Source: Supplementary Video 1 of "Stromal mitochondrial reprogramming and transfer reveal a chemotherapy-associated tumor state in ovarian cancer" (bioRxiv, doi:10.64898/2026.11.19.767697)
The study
The authors compare mitochondria of patient-derived carcinoma-associated mesenchymal stem cells (CA-MSC) with those of normal MSC, and study how CA-MSC mitochondria behave when these cells are cultured with ovarian cancer cells.

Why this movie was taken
It follows live CA-MSC and tumor cells together over time. CA-MSC express HyPer7, a hydrogen peroxide sensor, targeted to the mitochondrial matrix; only they carry it. It is shown as a pseudocolored 488/405 nm ratio, red being the most oxidized. OVCAR3 ovarian cancer cells are labeled with CellTrace Far Red, shown in gray. Tumor cells were plated the day before; CA-MSC were added about 30 min before imaging, in mixed medium with 2% serum. Single merged panel, confocal, 20x objective. Images were taken every 15 min as 12 optical sections about 0.69 µm apart; the section shown was chosen by hand and may change between time points. The printed clock runs from 0:00 to 8:30 h. Scale bar 25 µm.

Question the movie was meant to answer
When CA-MSC and tumor cells share a dish, where is the CA-MSC mitochondrial signal over time, and what is its oxidation ratio?

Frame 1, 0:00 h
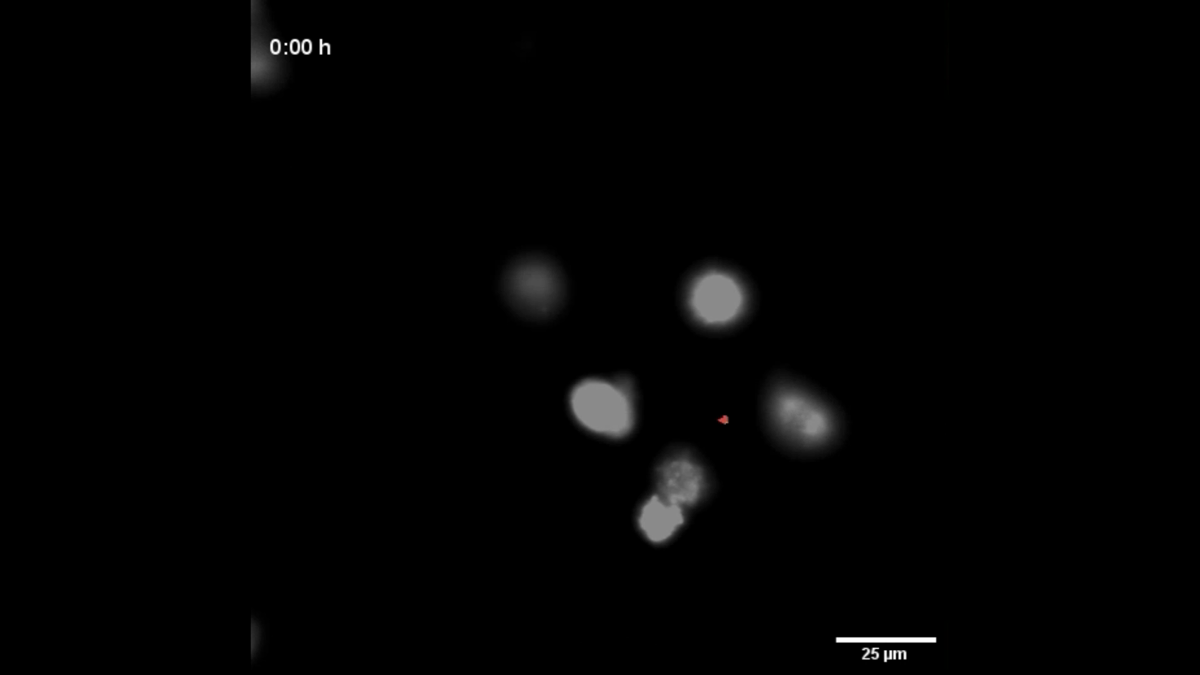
Two cell types share this dish: OVCAR3 ovarian cancer cells, marked by CellTrace dye bound to their proteins, and tumor-supporting stromal cells (CA-MSC), visible only through HyPer7 in their mitochondrial matrix. Respiration generates superoxide, which dismutates to hydrogen peroxide; peroxide oxidizes HyPer7, raising its 488/405 ratio, and the cell's thiol-reducing systems reset it, so the ratio reports the balance between the two. In other systems, stromal cells pass mitochondria to neighbors through nanotubes, vesicles or direct contact. Because the tumor cells make no HyPer7, matrix signal inside one would suggest CA-MSC origin, though a single section cannot by itself separate uptake from overlap.

At the start, the tumor cells are mostly compact and rounded, about 15 µm across, with one touching pair; although plated the day before, they show little spreading in this section. The only clear HyPer7 signal is one highly oxidized speck, about 3 µm wide, lying roughly 10 µm from the nearest tumor cells. No CA-MSC mitochondrial network is evident, probably because the recently added cells are still settling outside this plane or field. The speck could be part of such a cell, or released mitochondrial material or debris. No HyPer7 signal is visible within a tumor cell yet.

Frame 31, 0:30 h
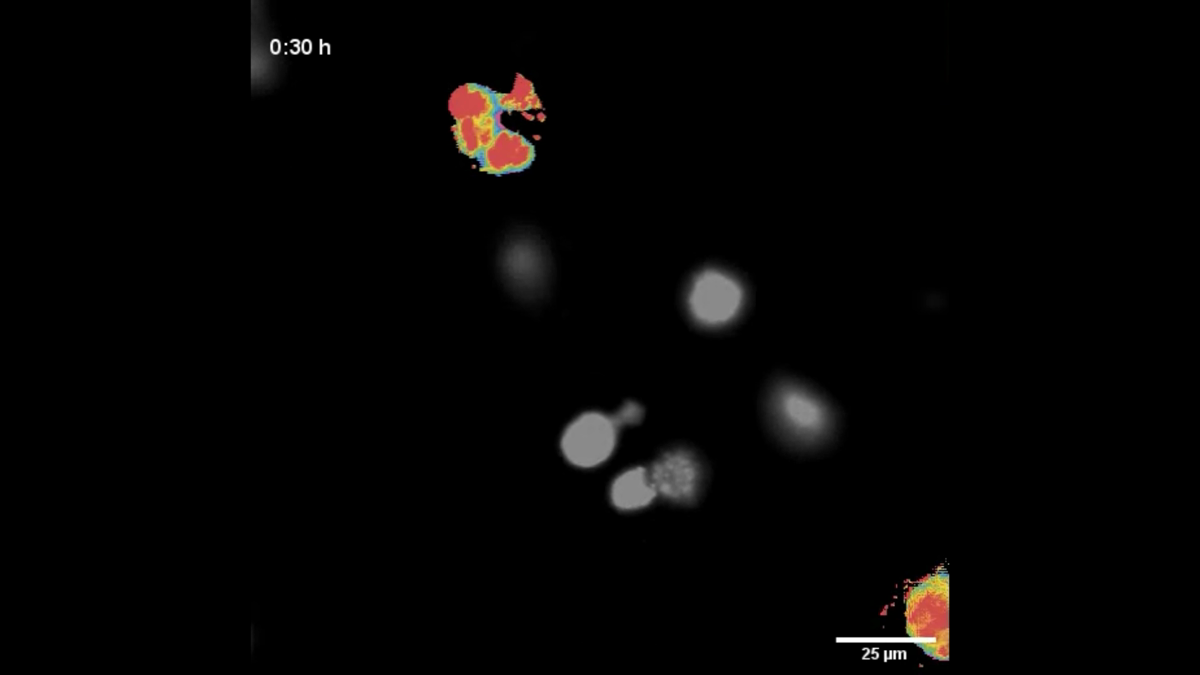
CA-MSC have now come into the imaged section, probably settling from the medium and starting to attach: after no HyPer7 signal at 0:15, two cell-sized bodies are present at 0:30, one cut by the field edge. Sinking or a changed section explains this better than crawling, given the sudden appearance. In the complete cell, about 24 µm across, mitochondria crowd into thick lobes around a signal-free notch, possibly the nucleus; a spread stromal cell would instead show a branching network. The lobe cores, a little under half of its HyPer7 area, read at the top of the ratio scale, and most of the rest lies just below, perhaps reflecting detachment and replating stress. The lower-ratio rims may come from weak, blurred edge signal rather than less oxidized mitochondria.

The nearest tumor cell lies about 12 µm away, and none contains HyPer7. The early speck had gone by 0:15, so it was probably floating material or left the section. Tumor cells also shift: the touching pair pivots without separating, while another cell moves toward it and shows a necked, CellTrace-positive bud, probably a bleb or trailing protrusion.

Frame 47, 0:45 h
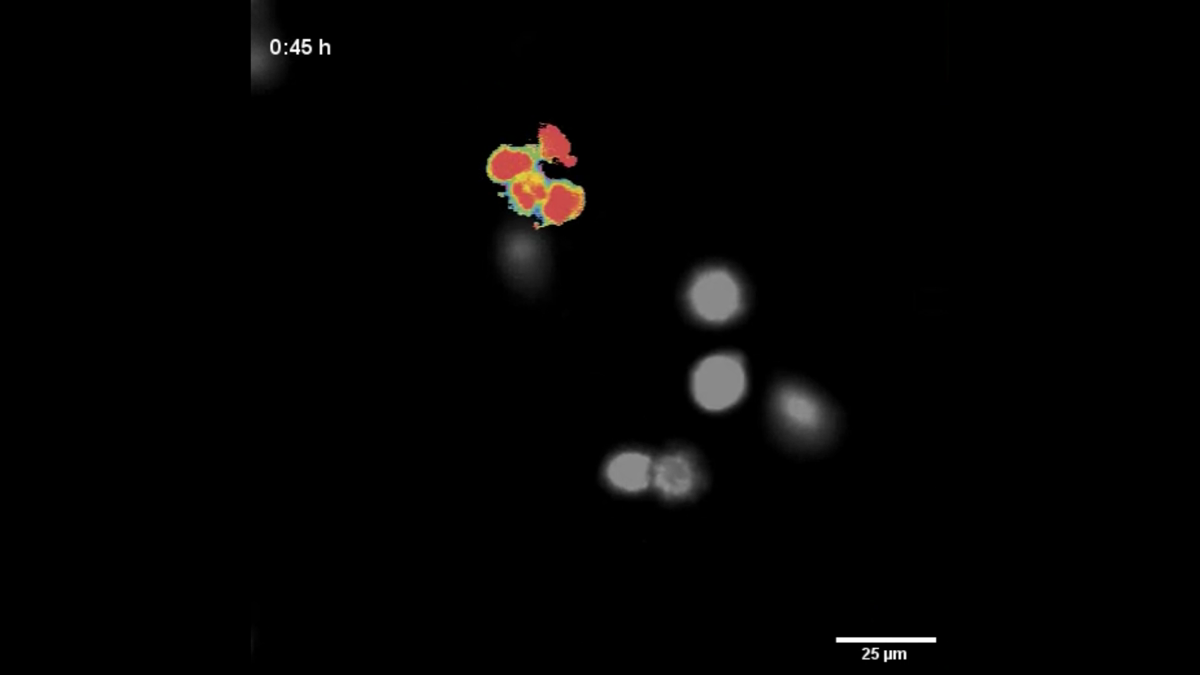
The CA-MSC has closed on a tumor cell without spreading, moving about 18 µm in 15 min until its margin abuts that faint, out-of-focus neighbor, which barely moved. Because the CA-MSC keeps its width, lobes and notch, it was probably carried as a loosely attached body rather than crawling, though active movement is not excluded. True contact cannot be judged, since the tumor cell lies mainly outside this section, and no HyPer7 appears inside it.

The lobe cores stay at the top of the ratio scale and cover nearly the same share of the body as before, so this approach brings no clear redox change. The lobes look more rounded; blebbing or a small cell cluster is possible, and the notch may be a gap rather than a nucleus.

The other CA-MSC has left the field or section. The budded tumor cell is gone from its place and a round one appears about 36 µm away; if they are the same cell, drift fits better than active motility. The touching pair stays joined.

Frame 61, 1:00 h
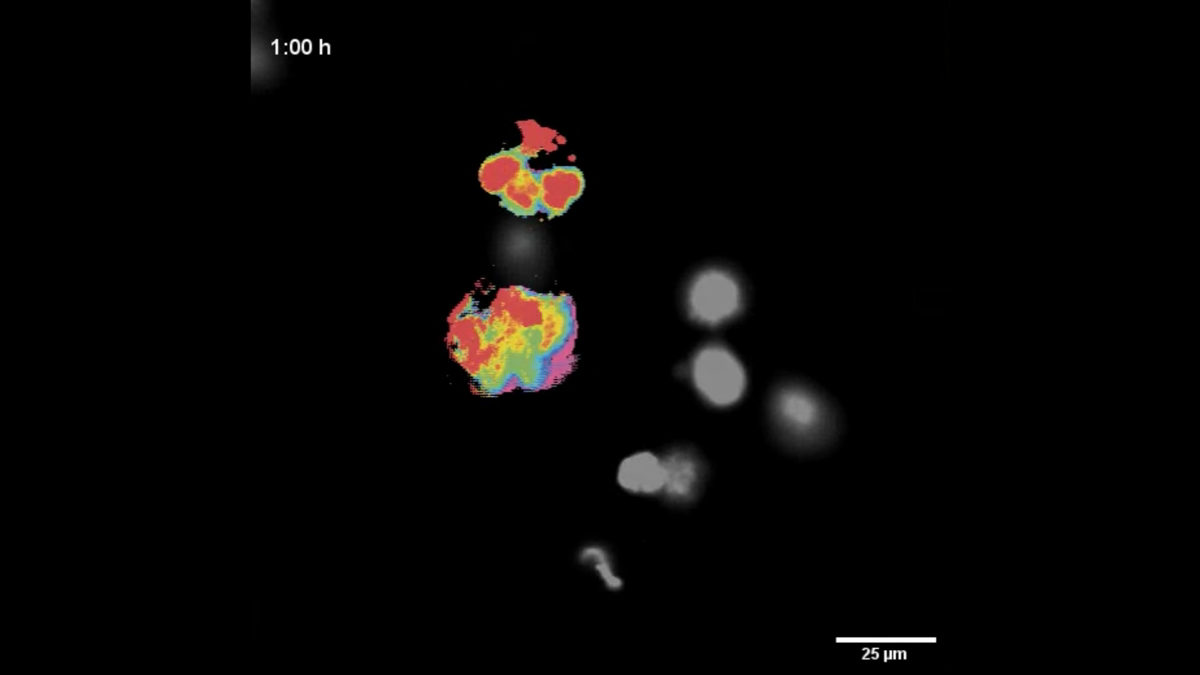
A second CA-MSC, or a small clump, has joined the first, probably by settling: a body about 32 µm across appears where the section held no HyPer7 15 minutes earlier. Its matrix ratio falls from the oxidized end on one side to the lowest values on the other. This could reflect mitochondria in different redox states, but the streaked edges suggest a loosely held cell moving during imaging, which could create such a one-sided gradient.

The first CA-MSC has nearly stopped travelling; its lobes shift only a few micrometers and stay highly oxidized, consistent with early attachment though still without spreading. Its outer lobe has changed shape, and a small HyPer7 fragment now looks separate, possibly a bleb or vesicle.

The faint tumor cell now lies between both CA-MSC, yet shows no clear internal HyPer7. Another tumor cell elongates and carries a faint side bud, while a curved CellTrace-positive strand, about 12 µm long, is probably a cell fragment or part of an out-of-plane cell.

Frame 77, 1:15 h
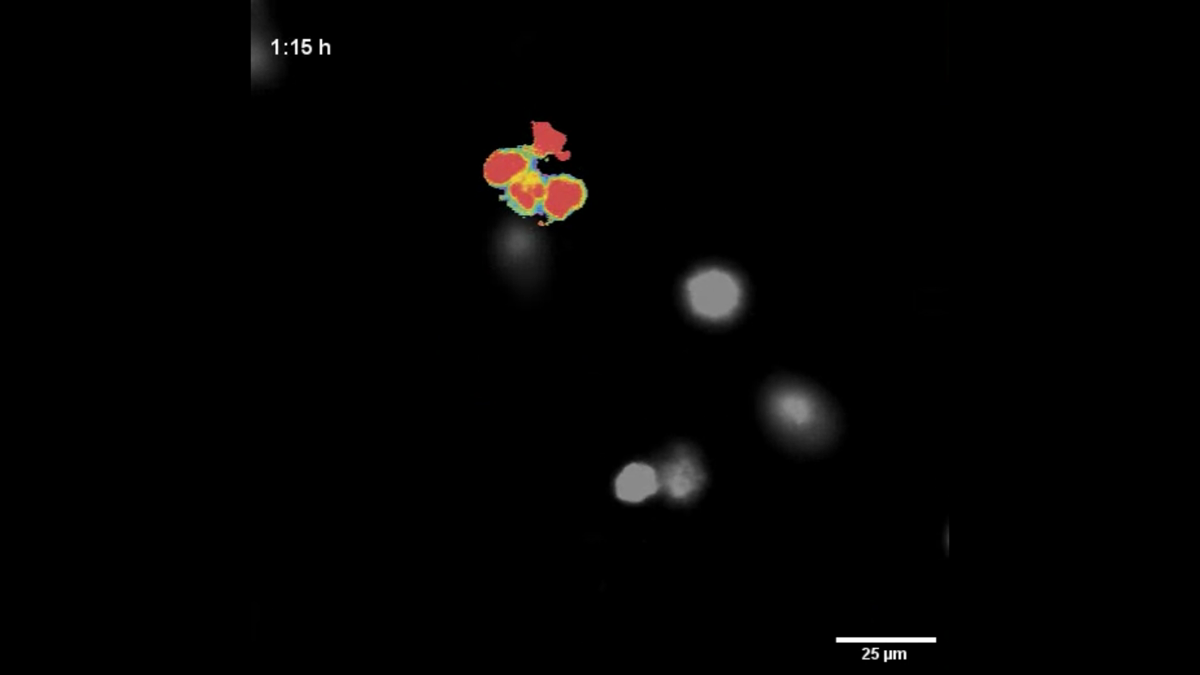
Attachment now separates the cells that stay from those that do not. The second CA-MSC or clump leaves the section within 15 minutes, as do the elongated, budded tumor cell and the curved strand. The remaining cells keep much the same sharpness and position, so a changed section is a poor explanation; these bodies were probably loose and drifted off. My earlier wording that the second CA-MSC had "joined" the first was too strong, and its departure supports motion during imaging as a source of its one-sided ratio gradient.

The first CA-MSC holds its place, its lobes shifting only 1–3 µm, which strengthens the case for early adhesion, yet it sends out no spreading edge. Its lobes remain at the oxidized end. The separate fragment is no longer visible, while a small knob stays on the outer lobe; reattachment cannot be told from loss.

The faint tumor cell still borders this CA-MSC without internal HyPer7. In the touching pair, one cell rounds up and shifts about 3 µm, but contact persists.

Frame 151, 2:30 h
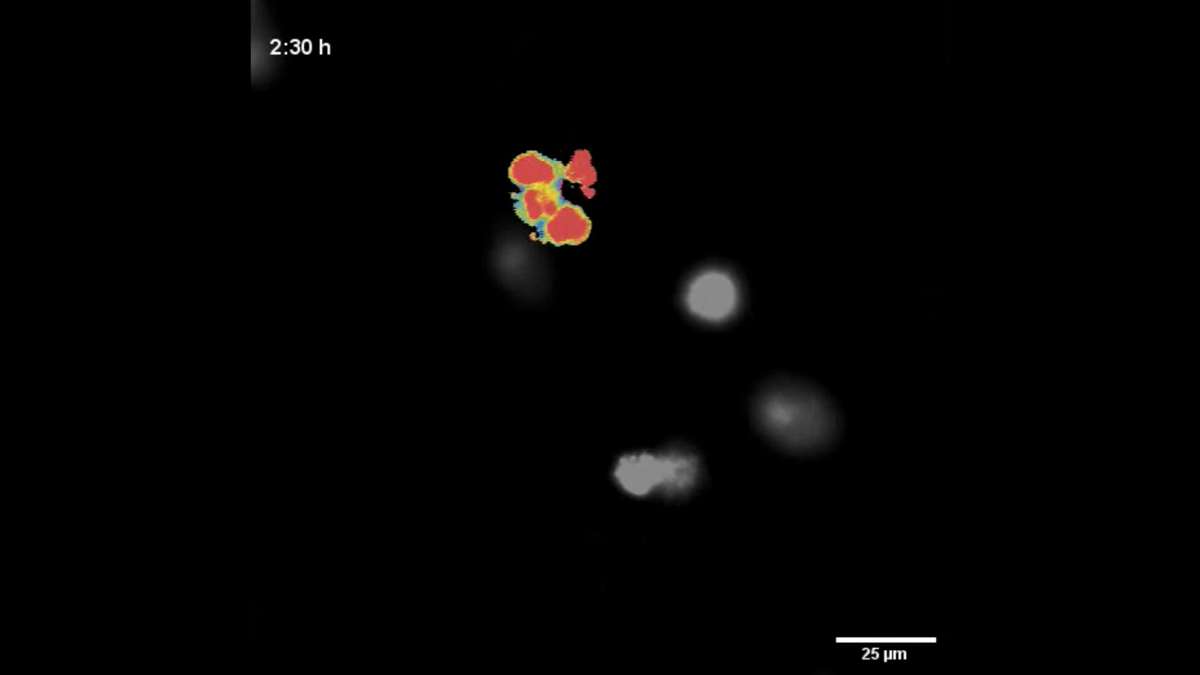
The CA-MSC body pivots rather than spreads. After a slight tilt the other way, its lobes turn steadily clockwise from about 1:45, ending roughly 30° from their 1:15 orientation. The two largest lobes stay about 16 µm apart, so the body turns nearly as a unit, probably around a small or weak attachment; this makes the firm early adhesion I favored less likely. Ordinary blebs usually retract within minutes, so lobes lasting over an hour better fit a clump of rounded cells or one damaged, lobed cell. The large lobes stay at the top of the ratio scale, where further oxidation would not show, while the outer lobe's brief lower-ratio patches do not last.

The neighboring faint tumor cell still shows no internal HyPer7; a tiny speck near its border recurs but remains at the CA-MSC's edge.

By 1:30, the touching tumor cells have lost their visible boundary, and they remain pressed together or overlapping. Cadherin-based compaction is possible. The brighter cell's ragged margin suggests small blebs or ruffles.

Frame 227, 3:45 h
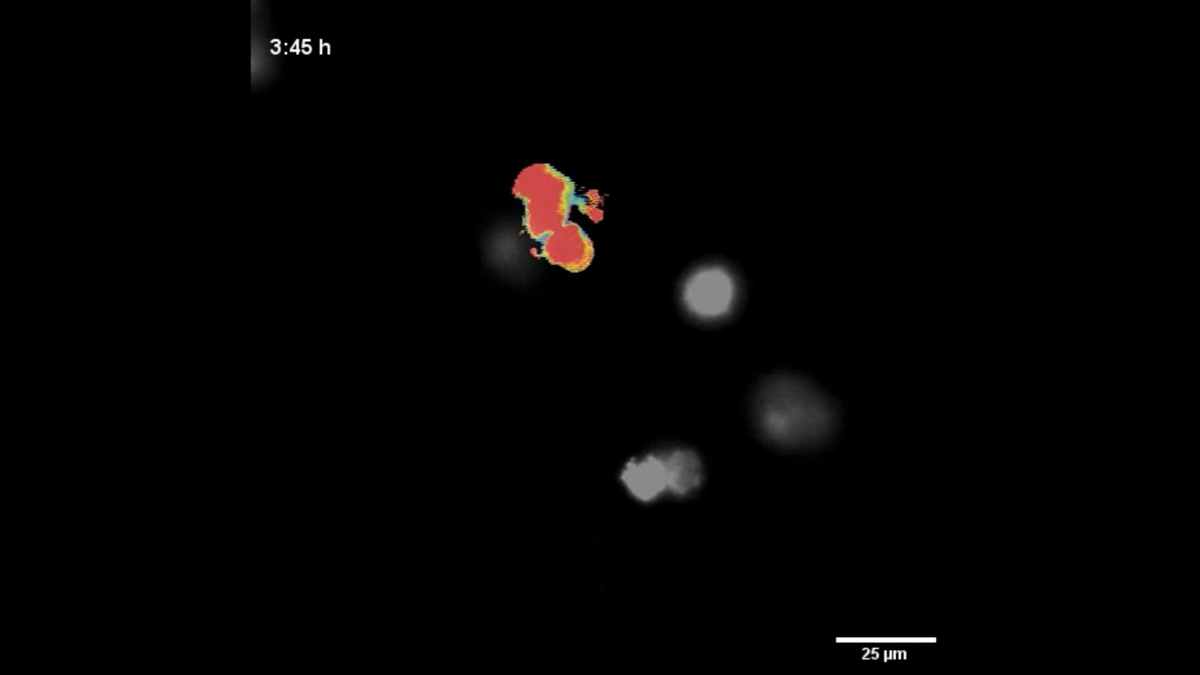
The CA-MSC body still fails to spread more than four hours after plating, though in other work MSC begin spreading within about 2 h of seeding (PMC3942626). Its large lobes turn only slightly further and stay about 17 µm apart, while the whole body slides roughly 5 µm alongside the faint tumor cell, consistent with weak attachment. Damaged or dying cells, or a poorly attached clump, seem most likely.

The matrix ratio swings rather than climbs. The middle lobe nearly loses its lower-ratio patches at 3:15, regains some at 3:30 and loses them again at 3:45, so the share of the body at the top of the scale goes from about half to three quarters and back to about 60%. Because the low-ratio rims also switch sides, motion during imaging or a slightly different section explains this better than steady oxidation, although short redox changes remain possible. From 3:30 the outer lobe shrinks to small fragments, by breakup or by leaving the section.

The tiny speck travels with the CA-MSC while the tumor cell shifts the other way, arguing against uptake.

The touching tumor cells show a boundary again, weakening the compaction I suggested.

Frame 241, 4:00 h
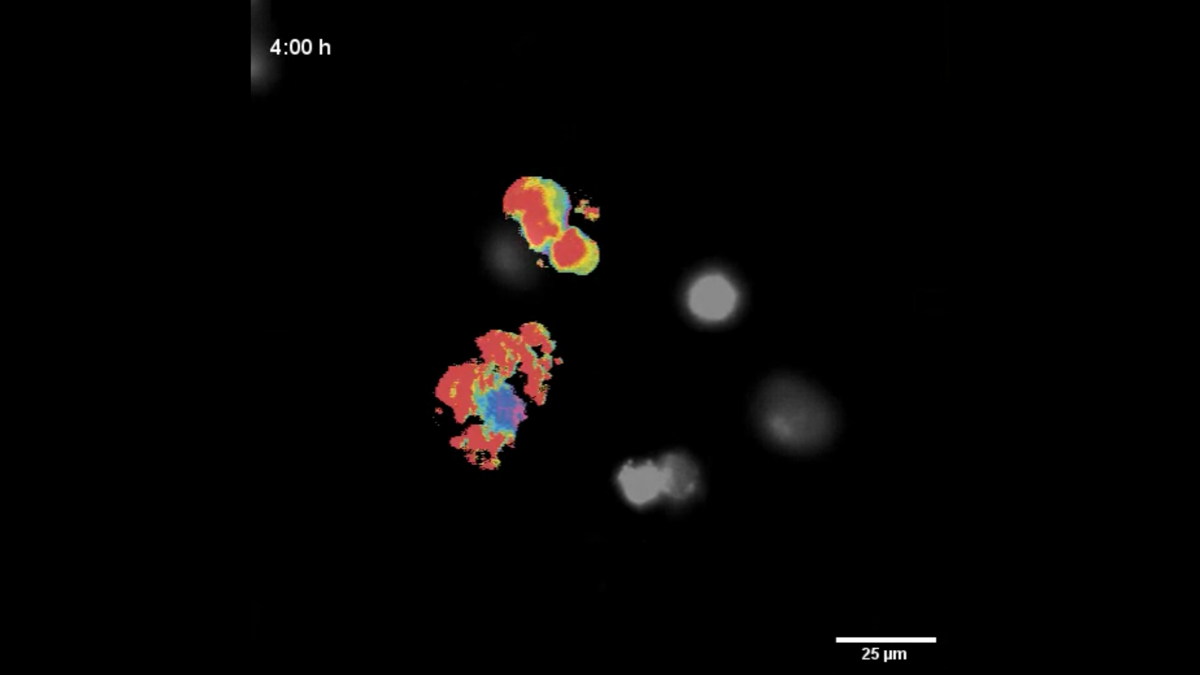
A second CA-MSC body, about 35 µm across, has entered the section, probably by settling or drifting in. Nothing was there 15 minutes ago, and the tumor cells keep their sharpness, which argues against a changed section. Its irregular mitochondrial lobes read at the oxidized end around a low-ratio zone about 12 µm wide, so a clump or a damaged cell seems more likely than a spreading one. The central zone may hold more reduced mitochondria, but 405-excited autofluorescence from dying material or movement between the two excitations could also lower the ratio.

The first CA-MSC stays rounded and lobed, and its outer fragments shrink further. Lower-ratio bands widen along the same side of both large lobes while their cores stay at the top of the scale; this shared side fits motion as well as local reduction. It also weakens the further oxidation I considered at 3:45.

Neither body places HyPer7 clearly inside a tumor cell; the tiny speck remains at the faint cell's border.

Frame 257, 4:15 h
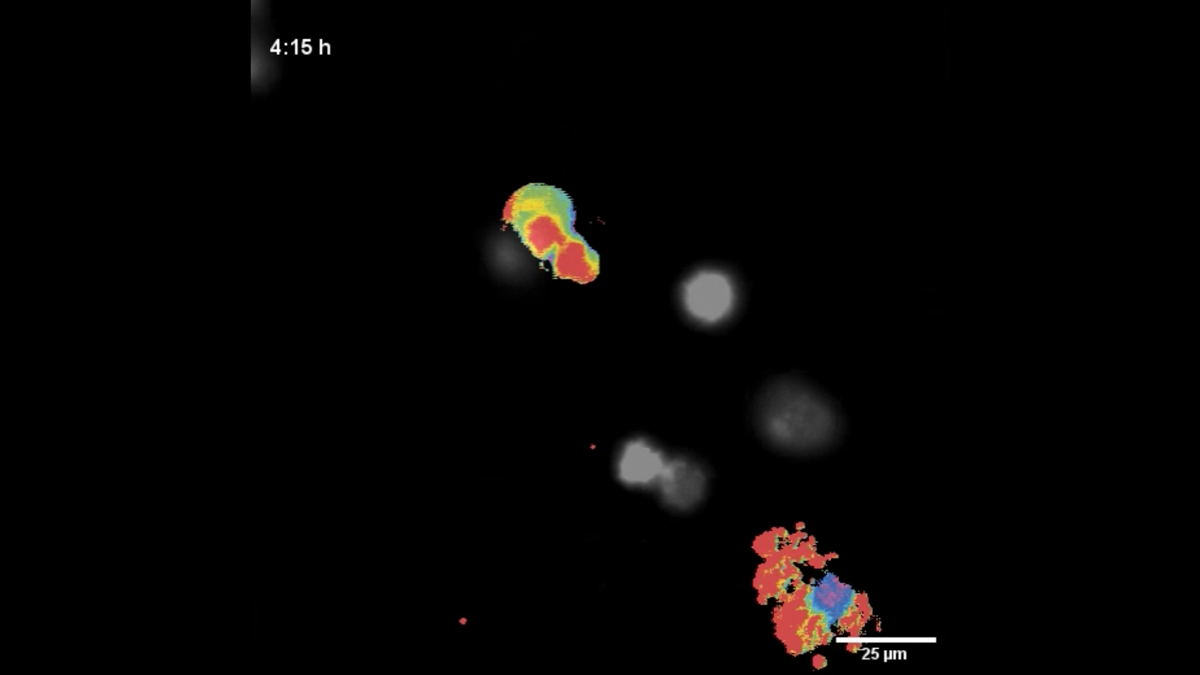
The second CA-MSC body is not anchored either. A body of similar size, with the same oxidized lobes around a low-ratio zone about 12 µm wide, now lies roughly 95 µm away beyond the touching tumor cells. If it is the same one, over 6 µm/min is too fast for stromal cell crawling and fits drift. The zone's survival through this move makes a motion artifact less likely, leaving autofluorescence or genuinely more reduced mitochondria. Two isolated oxidized specks, 1–2 µm wide, are new. One lies near the direct route, about 6 µm from the touching pair, so shedding is possible but unproven.

In the first CA-MSC, most of the upper lobe falls to mid-scale while the middle and lower cores stay at the top. A local fall in oxidation is possible, but streaked edges leave motion open. Its outer fragments nearly vanish.

The touching tumor cells pivot, and the brighter one loses its ragged margin. No HyPer7 is clearly inside a tumor cell.

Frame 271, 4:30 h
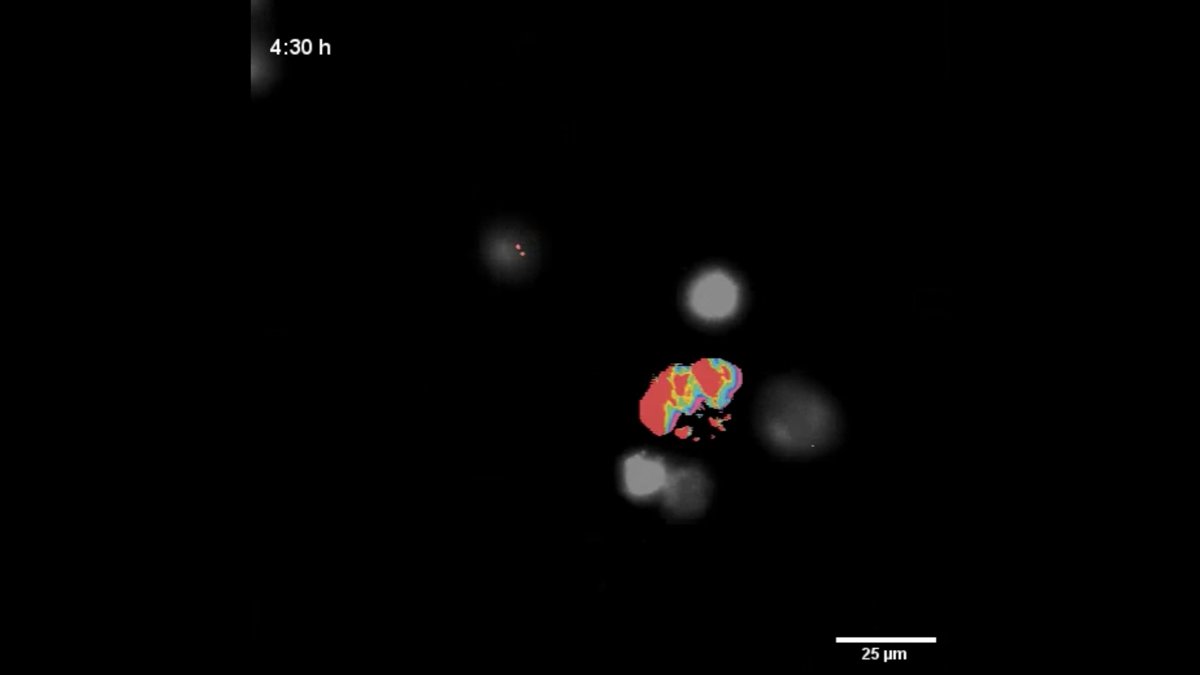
HyPer7 now lies well inside the faint tumor cell's outline for the first time: two highly oxidized specks, each about 1 µm wide, sit 5–7 µm within its dim margin after the lobed CA-MSC body leaves its side. They lie within about 2 µm of that body's former edge, so they may have been hidden beside it, or its departure may have left mitochondrial fragments or vesicles behind. The tiny speck long seen at this border is gone from its old place, about 8 µm away; it may have left with the body or be one of the pair. In other cultures, MSC under oxidative stress shed vesicles carrying partly depolarized mitochondria, which macrophages take up (PMC4598952). The specks are sharp while the cell is blurred, so they could rest on, above or below it; similar specks were loose in the medium at 4:15. This makes transfer possible but does not establish uptake.

A lobed CA-MSC body about 25 µm wide now lies some 50 µm away, beside the touching tumor pair. Its closely packed lobes and lack of a low-ratio core resemble the first body more than the second, so the first probably detached and drifted, as its weak attachment suggested. Its cores remain highly oxidized; the graded, streaked edges fit motion. The second body has left the section or field.

